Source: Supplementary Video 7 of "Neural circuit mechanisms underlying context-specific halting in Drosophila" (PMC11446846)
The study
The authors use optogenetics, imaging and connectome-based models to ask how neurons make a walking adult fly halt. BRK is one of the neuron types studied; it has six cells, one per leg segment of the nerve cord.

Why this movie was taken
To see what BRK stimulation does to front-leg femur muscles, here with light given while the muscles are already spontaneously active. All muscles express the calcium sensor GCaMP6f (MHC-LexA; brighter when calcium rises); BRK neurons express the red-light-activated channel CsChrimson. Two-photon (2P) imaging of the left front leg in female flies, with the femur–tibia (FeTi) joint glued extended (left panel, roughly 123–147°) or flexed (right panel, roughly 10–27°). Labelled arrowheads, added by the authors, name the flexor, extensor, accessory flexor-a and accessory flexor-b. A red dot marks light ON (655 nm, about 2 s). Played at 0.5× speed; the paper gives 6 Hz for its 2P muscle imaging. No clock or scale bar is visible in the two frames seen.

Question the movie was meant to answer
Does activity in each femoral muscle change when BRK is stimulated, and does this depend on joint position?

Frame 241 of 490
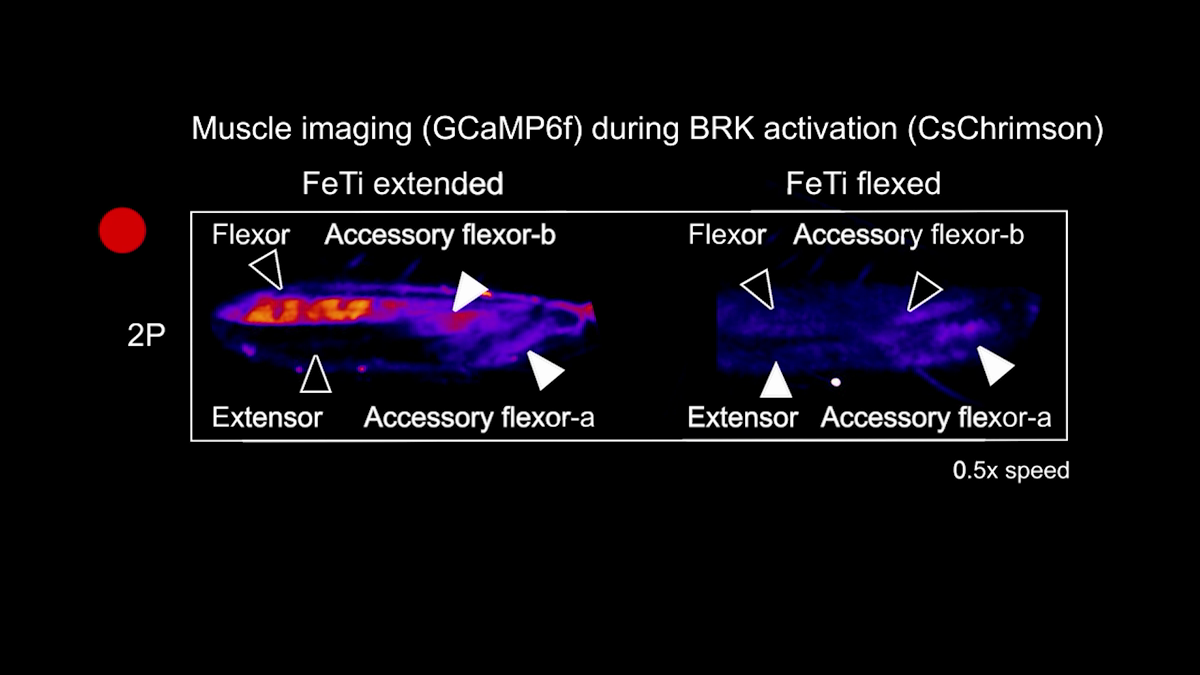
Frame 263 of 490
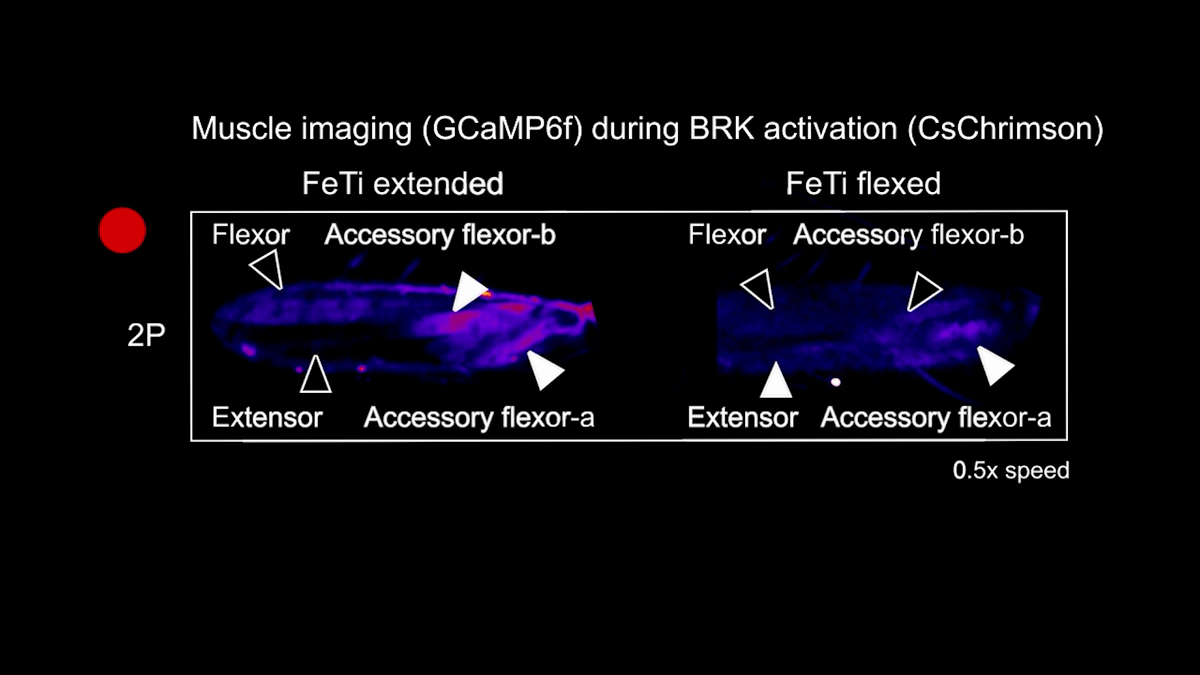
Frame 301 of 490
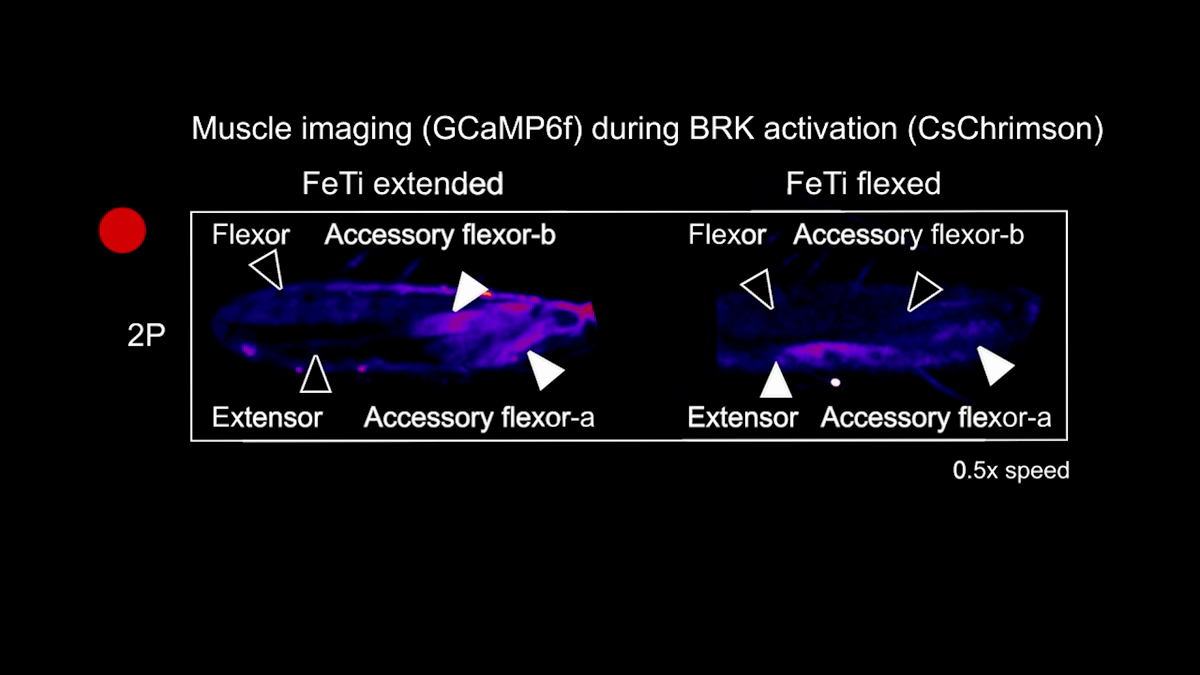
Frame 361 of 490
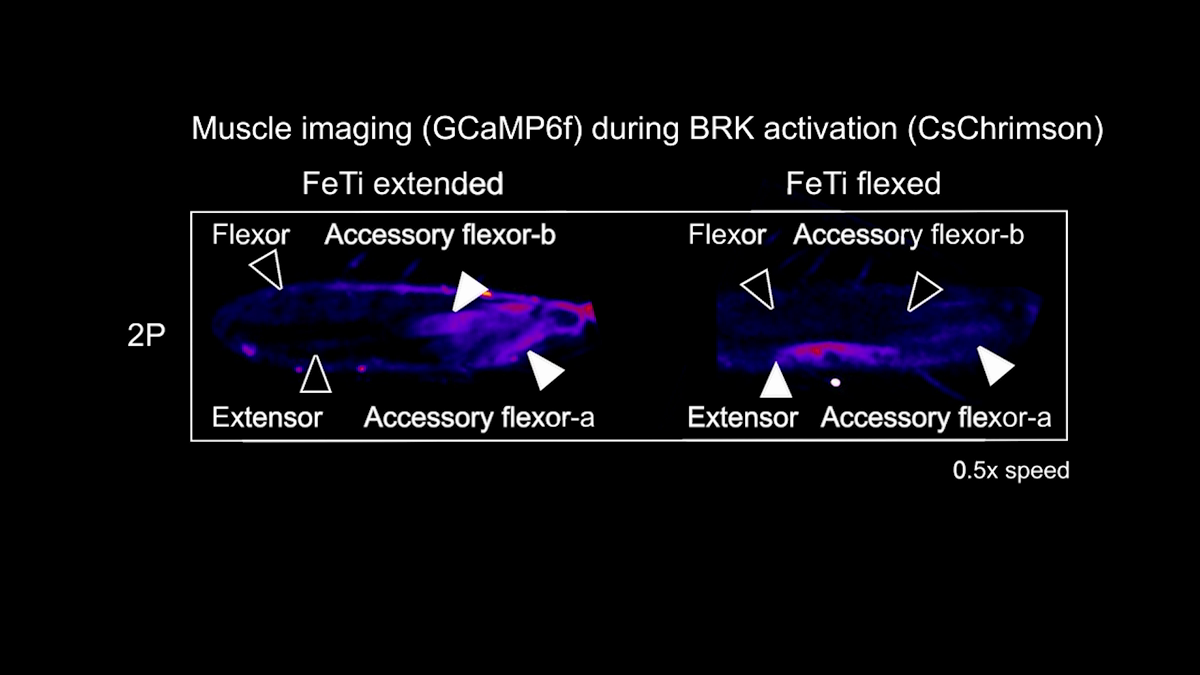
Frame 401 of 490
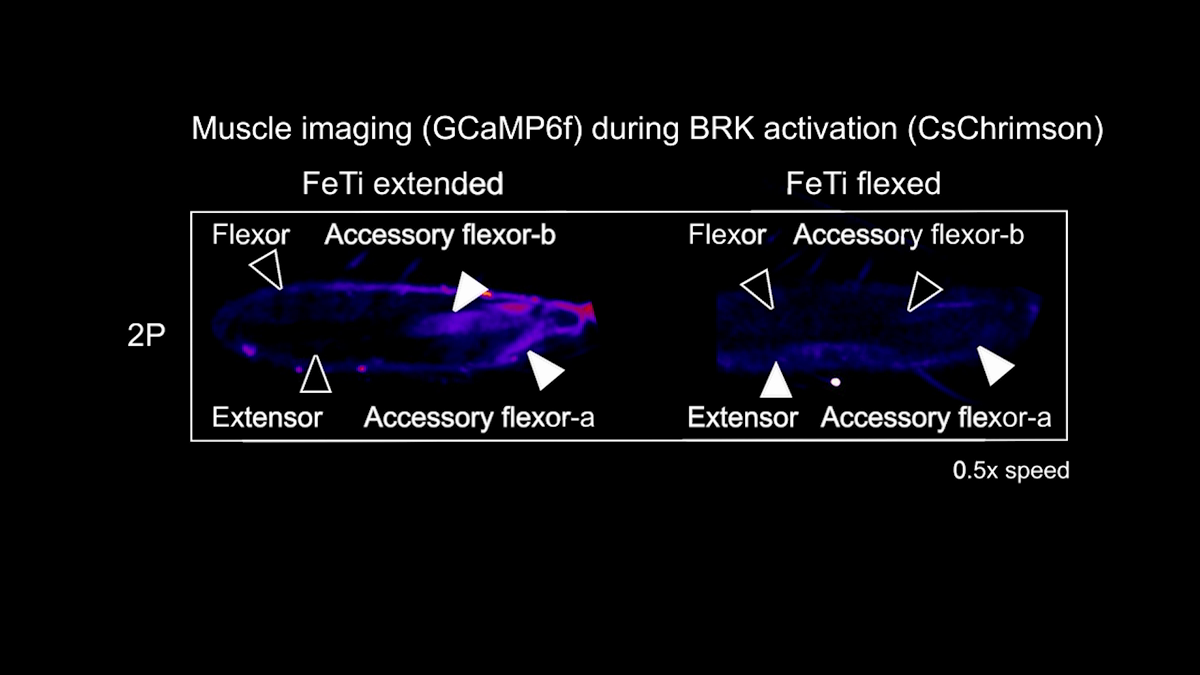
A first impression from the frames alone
An unlabelled distal fibre group brightens with BRK light and outlasts every named muscle. Frames: this patch is only moderately active during the spontaneous flexor burst. It brightens in the images after light onset, just as the main flexor collapses. It stays bright while accessory flexor-b weakens (frames 361-401), remains visible when accessory flexor-b reaches background (frame 423), and is still above its starting level at frame 483. Inference: its time course differs from both the main flexor and accessory flexor-b. It may be a separate motor unit, perhaps slow or tonic, or a fifth muscle compartment not covered by the four labels. A slow unit that BRK recruits and that holds on after light-off would suit holding a posture. Slower calcium clearance or tension-related tissue movement are simpler alternatives.

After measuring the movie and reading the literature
Fibres beside the knee relax last after halting
In two recordings of a fly's leg held straight, a small strip of thigh-muscle fibres beside the knee was the last to go quiet after halt-promoting neurons were switched off, probably because it belongs to the slow fibres that hold posture.

Not tested here: which motor neuron feeds the patch, whether its calcium simply clears slowly, and whether BRK rather than visible light drives it. None can be settled from display movies, and control flies often responded to the LED under two-photon imaging.

What is seen is firm. With the knee glued extended, the main flexor collapses when the light comes on, while fibres near the knee stay lit. A patch under the flexor-side cuticle, named by no arrowhead, is the last to fade in 2 of 2 extended two-photon recordings: this movie and Supplementary Video 6. In this movie it rises about 60% between the last dark and first light image and averages 1.37 times its late-burst level, while the flexor falls to 0.13. Three images after light-off begins, accessory flexor-b keeps 6% and the accessory flexor-a strip 40%; the patch keeps 72%, and 51% at the end. Cuticle and position are steady.

Several measurements narrow the first reader's account. The patch had been as bright early in the burst, so light restores its maximum rather than exceeding it. It is not the only late region: in this movie accessory flexor-a is late too. In Video 6 its lag is only about 0.2 s and it almost returns to rest. In flexed legs no lasting dorsal signal appeared, 0 of 2.

Is it a separate unit? Clustering of whole traces joins it to accessory flexor-a in this movie at three to five clusters but separates them at six and seven, and at every setting in Video 6. Its rise in Video 6 is later than that of accessory flexor-a. This shows unlike time courses, not separate innervation, since clustering also divides gradients.

The source paper supplies most of the biology: accessory flexor-a is assigned to slow, posture-holding motor neurons, and stays highest when BRK is driven during ongoing activity. From rest, however, accessory flexor-a and -b decay together in its averages, so lasting activity is not a fixed property of the named muscle. One of its two extended-leg maps reaches the dorsal edge without labelling it. The nearest outside paper, PMC7347388, describes a distal slow flexor neuron that fires at rest and holds steady force, among eight or nine serving that region.

I therefore read the patch as probably slow postural fibres, within or beside accessory flexor-a, at about 60%. Slow calcium clearance and out-of-plane movement remain possible. What is new is small: the order of decay within the distal fibres, in two recordings.

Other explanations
1. A separate compartment outside the slow accessory flexor-a pool, for instance part of accessory flexor-b or a muscle not named, about 20%. For: k-means separation and later rise in Video 6, decay far slower than accessory flexor-a in Video 7. Against: n = 2 recordings, no anatomy, and Fig. 4m names only four muscles.
2. Same drive with slower calcium clearance, about 12%. For: late rise and late fall in Video 6 look like filtering. Against: in Video 7 the patch fell 35% in one image (b6-b7), while after light-off its steps were about 2, 6, 18, 15, 10 and 7%, levelling near half; but the early dip may be out-of-plane movement. This rival is not excluded.
3. Movement, scatter or cuticle light, about 8%. Against: drift at most 0.15 px, cuticle flat, and fibres just below fall to 0.12 while the patch keeps 0.51. Out-of-plane shift was not testable and could produce the dips and part of the step at light onset.
4. Black-level clipping hides weak tails in accessory flexor-b; it cannot by itself leave the patch at half amplitude (inference).
5. A response to visible light rather than BRK: the Methods say control flies often responded to the LED under 2P, and no 2P control movie exists among those listed. BRK specificity is untested.

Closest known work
PMC7347388 (opened, passages; nearest outside the source): muscle GCaMP in the fly femur clustered into several flexor groups; a slow motor neuron to distal fibres with about 30 Hz resting firing and constant force; 8-9 neurons serve that region; distal calcium signals were weak and noisy. Same: distal slow postural flexors and several functional clusters. Different: no BRK, no order of decay within distal fibres.
PMC11446846 (source, opened): sustained accessory flexor-a as slow postural fibres; the dorsal strip is not split out.
Left as new: in two extended-leg 2P recordings the dorsal edge of the distal fibres is the last to decay. Other search hits (e.g. PMC12844901, PMC13384506) were seen as openings only.

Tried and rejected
- In-plane drift, cuticle brightening, scatter from fibres below, ROI choice: rejected as sole causes.
- Brightening beyond the burst maximum: not supported.
- A generally longer-lasting accessory flexor-a: not in Video 6, nor in Fig. 4k,l averages.
- Same strip in flexed legs: no lasting signal.
- Video 6 1P as a third example: too blurred.
- The pixel ranking in a check for Video 6 used a window too soon after light-off (patch 0.96, others 0.81; 13.8% of other pixels above the patch median), so a check is used for that movie.
- Pure Fire colour inversion fitted poorly, so a red/blue mapping was used.
- My earlier statement that the patch lost about 10% or less per image after light-off was wrong; steps reach 18%.
- Searches for a finer split of distal flexors found no closer match.

